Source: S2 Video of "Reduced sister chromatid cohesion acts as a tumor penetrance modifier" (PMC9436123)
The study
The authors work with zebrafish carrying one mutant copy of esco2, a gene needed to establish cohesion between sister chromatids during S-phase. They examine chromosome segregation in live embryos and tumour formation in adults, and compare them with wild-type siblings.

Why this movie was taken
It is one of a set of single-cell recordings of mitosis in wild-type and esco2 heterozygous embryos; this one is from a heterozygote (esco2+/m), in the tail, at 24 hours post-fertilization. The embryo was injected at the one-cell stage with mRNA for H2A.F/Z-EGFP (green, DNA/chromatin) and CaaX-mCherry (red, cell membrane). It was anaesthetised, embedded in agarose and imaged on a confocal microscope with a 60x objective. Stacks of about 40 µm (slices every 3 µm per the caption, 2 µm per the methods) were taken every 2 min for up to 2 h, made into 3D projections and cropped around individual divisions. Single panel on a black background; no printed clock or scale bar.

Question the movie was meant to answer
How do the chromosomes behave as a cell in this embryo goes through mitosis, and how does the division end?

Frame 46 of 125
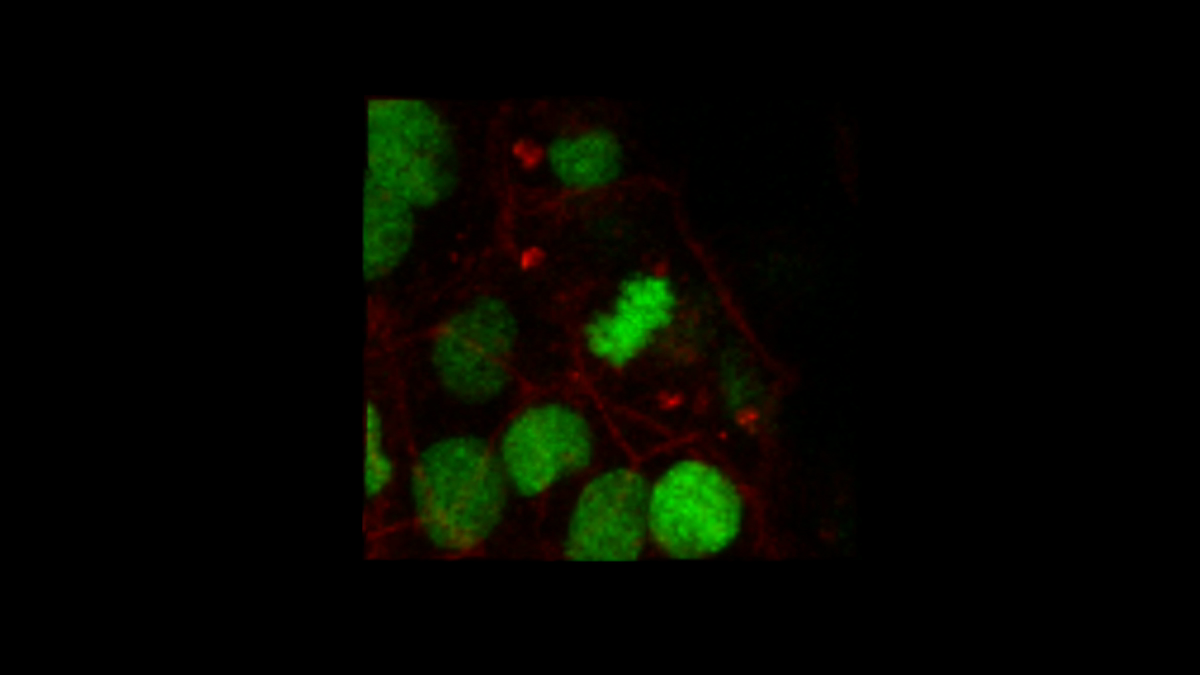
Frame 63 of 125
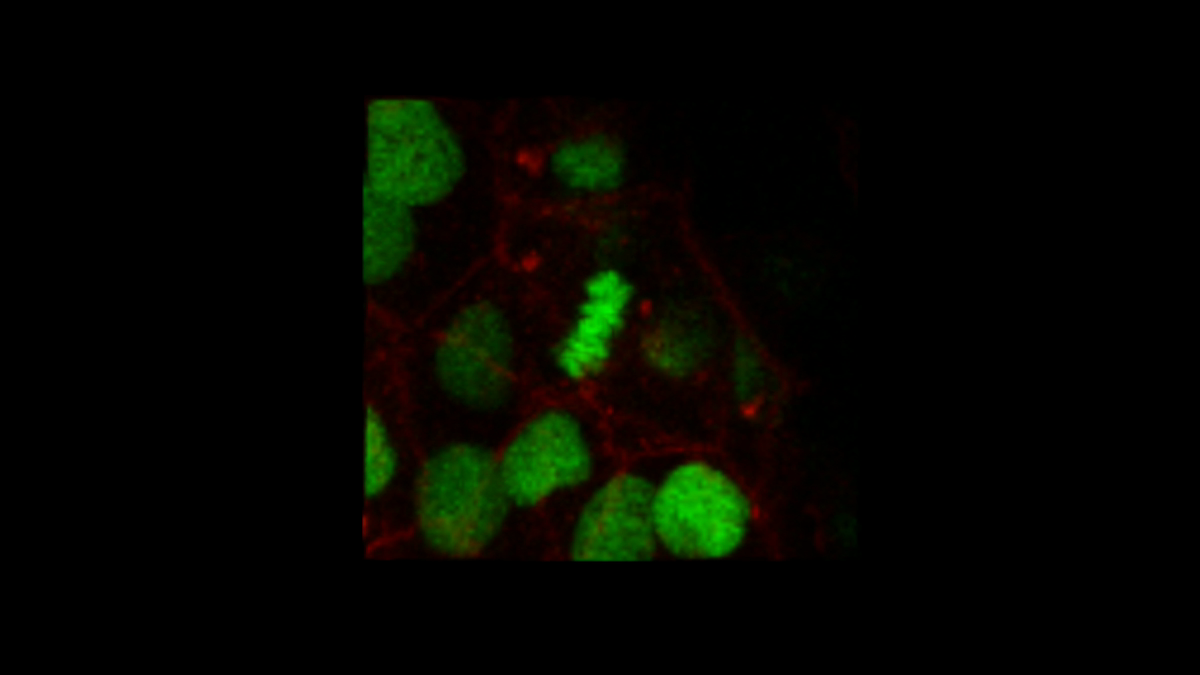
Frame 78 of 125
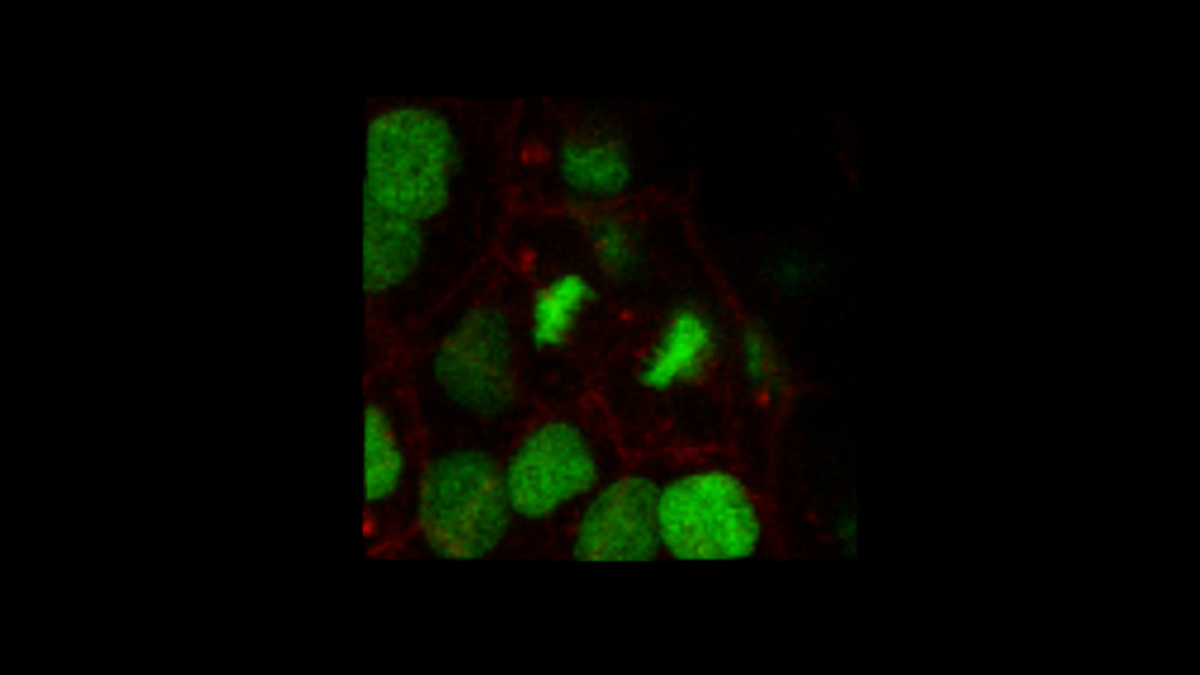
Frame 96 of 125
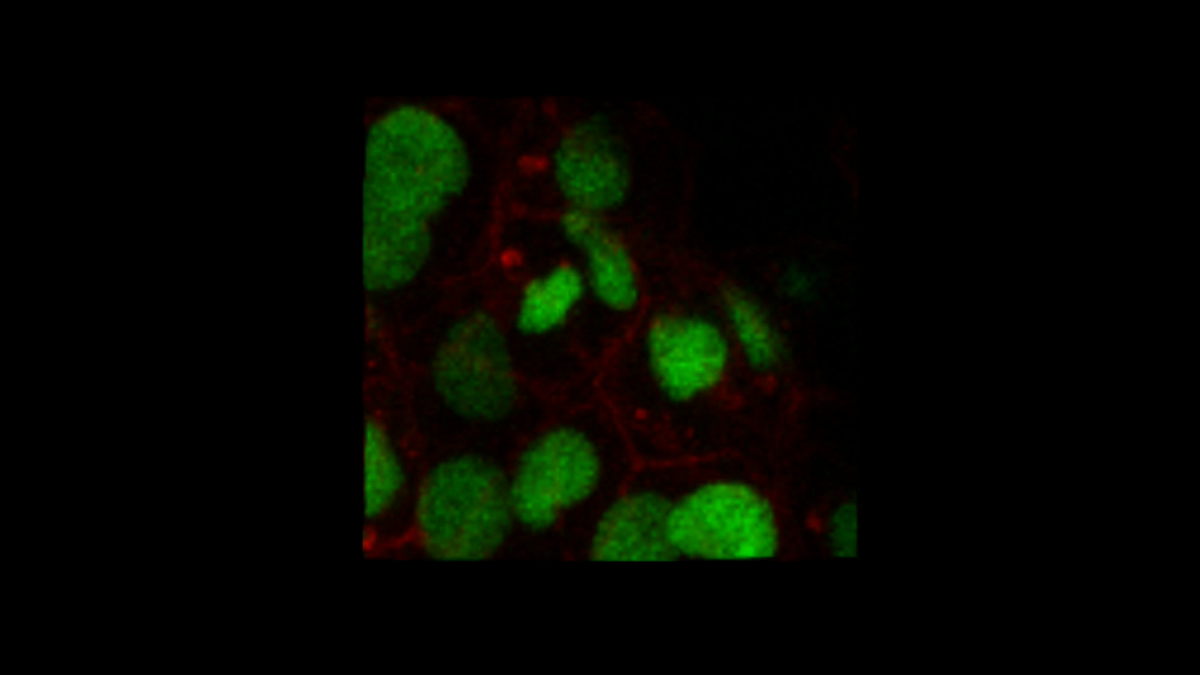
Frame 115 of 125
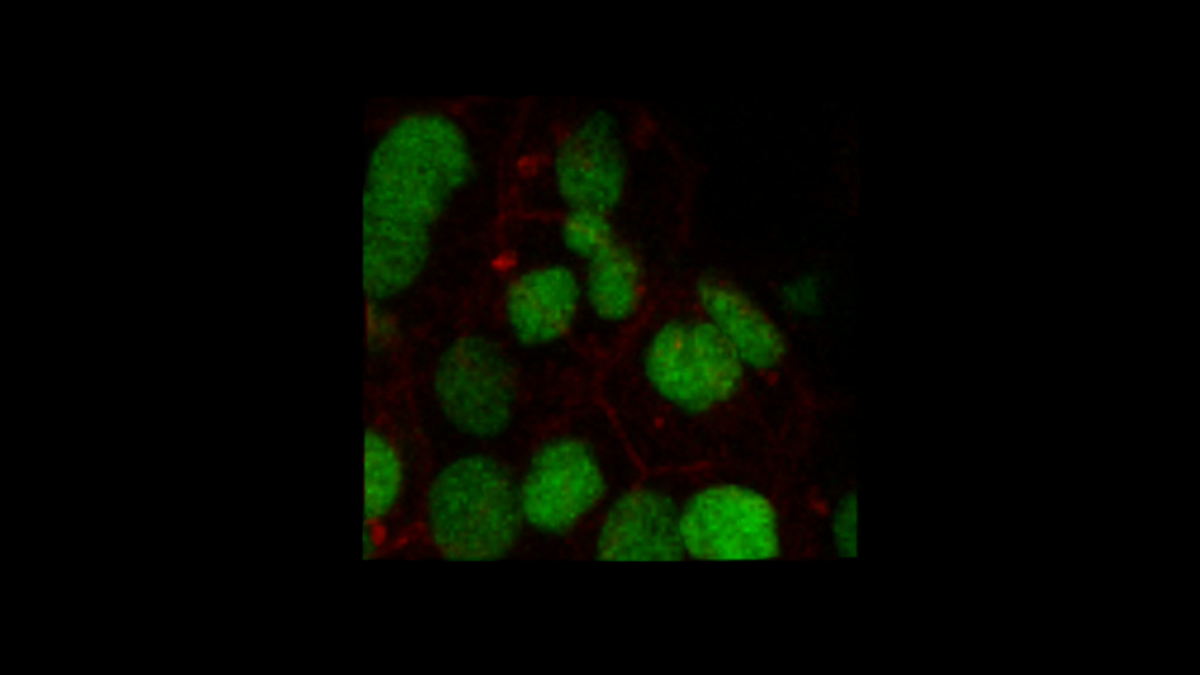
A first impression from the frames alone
Anaphase bridge and trailing clump that clear within about one stack, leaving a tail on the outer set. Seen: at frame 75 a thin chromatin strand joins the sets and ends in a dense clump that lags behind the outer set. By frame 78 the gap is clear, and the outer set carries a tail where the clump had been, still visible at frame 82. Inference: the clump was probably a late-segregating chromosome or arm pulled into the outer set, and the strand was probably stretched arms or catenated DNA. Known: merotelic attachment, unresolved catenation and weak cohesion can all give trailing chromatin, and brief bridges also occur in normal anaphase. If it is enriched in heterozygotes, mild loss of Esco2 dose would leave metaphase looking normal but disturb anaphase.

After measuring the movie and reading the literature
A brief chromatin bridge in one dividing cell
In one dividing cell of a zebrafish embryo with one faulty esco2 copy, a strand of DNA was seen joining the two separating chromosome sets in a single image and was gone by the next; the authors describe and picture this same event themselves.

First, what is missing. The movie is a projection with no centromere or spindle label and one image every 2 min, so whether the strand truly joins the sets, what it is made of, and why it formed are untested. The only test of genotype went against the claim: the paper counts one bridge in 132 heterozygous and none in 73 wild-type divisions, p=1.0.

What is seen, in one division: the 125 frames are 27 images, each repeated. In the stack shown at frames 73-77 the two chromosome sets have just parted, and a continuous strand joins them. Its signal stays at or above 67 where the gap reads 2, and it ends at a bright clump beside the lower end of the outer set. In the next stack the gap is at background, and the outer set has a pointed end, still there at 82. So the first reader's observation holds.

The clump is joined to the outer set more strongly than to the strand (105 against 65) and holds about a tenth of the projected signal. I infer that it is more likely the held-back rim of the set than one late chromosome; projected brightness is weak evidence for that.

Is it unusual? I measured the joining level in the first anaphase stack of four other divisions. Wild-type S1 gives 0.19-0.27 of peak, S3 0.20-0.23 (saturated), the lower S6 cell 0.15-0.17 and the upper S6 cell 0.02-0.05, against 0.30-0.32 here. With smoothing matched to magnification the wild-type cell comes close. Three of four divisions thus show some link in early anaphase, and all three weaken or clear in the next stack. What sets S2 apart is the single discrete strand, 0 of the other 4, a judgement of shape by eye.

The paper reports this event. The text names one anaphase bridge and this video, the caption says it is resolved, Fig 4A arrows the strand at t=26 with separate sets at t=28, and Fig 4C lists the fate as DNA damage, which nothing in the movie shows. Figs 3 and 5 show spreads and micronuclei, not bridges. The same group found bridges in 29% of divisions of homozygous esco2 mutants.

All defects together are more frequent in heterozygotes (12/132 v 1/73, p=0.035), but four of the twelve are from one embryo. A real event, already printed; low interest.

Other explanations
1. Ordinary stretched trailing arms caught early, about 25%: for, weaker links in 3 of 4 other first-anaphase stacks, wild-type S1 reaching 0.27 v 0.30 in S2 when smoothed alike, and S1 and S6 clear by the next stack while S3 falls to 0.11; against, here one discrete strand ending in a clump, elsewhere diffuse haze or several faint fingers.
2. Merotelic or otherwise mis-attached lagging chromosome (the authors' caption: chromatids inaccurately attached), about 8%: for, a trailing clump; against, no isolated body is left in the gap. Not testable without centromere and spindle markers.
3. Overlap of material at different depths, about 2%: against, end-to-end continuity and clearing together.
4. Splice, repeat or saturation artefact: rejected.

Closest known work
PMC9436123 (source; passages read, Figs 3, 4, 5 viewed): the same event, reported and pictured. Left over: only the undescribed clump and tail.
PMC4527282 (opened, passages): nearest other paper; same laboratory and imaging in homozygous esco2 mutants, lagging chromosomes in 37% and anaphase bridges in 29% of divisions (means per embryo, 43 divisions), no errors in 11 wild-type divisions. Differs: homozygous, scattered chromosomes, bridges with decondensed chromatin at cytokinesis; here the bridge clears in early anaphase.
PMC2734174 (opened): Roberts syndrome fibroblasts; searching bridge and lagging gave nothing relevant.
PMC4718638, PMC6316547, PMC7276528 (search abstracts only): chromosome bridges and unresolved DNA links in general.

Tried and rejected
Splice or repeat artefact: repeats are only a display of single stacks. Saturation: none in S2, but S3 is saturated, so its ratio is weak evidence. First comparison with S1 (0.19) used unequal smoothing; repeated with matched smoothing it rose to 0.27. My first report counted 3 of 3 movies with faint links and left out the S6 upper cell (0.03), which shows almost none: per division it is 3 of 4. Daughter size comparison dropped for overlap. No separate fragment left in the gap after 78; the dim nucleus near (612,255) was already coming into view and is a neighbour. Enrichment from the paper's counts: bridge 1/132 v 0/73, p=1.0; missegregation 5/132 v 0/73, p=0.16; any defect 12/132 v 1/73, p=0.035 but cells are not independent, 4 of 12 being from one embryo. Zero of 73 allows up to about 4% in wild type.

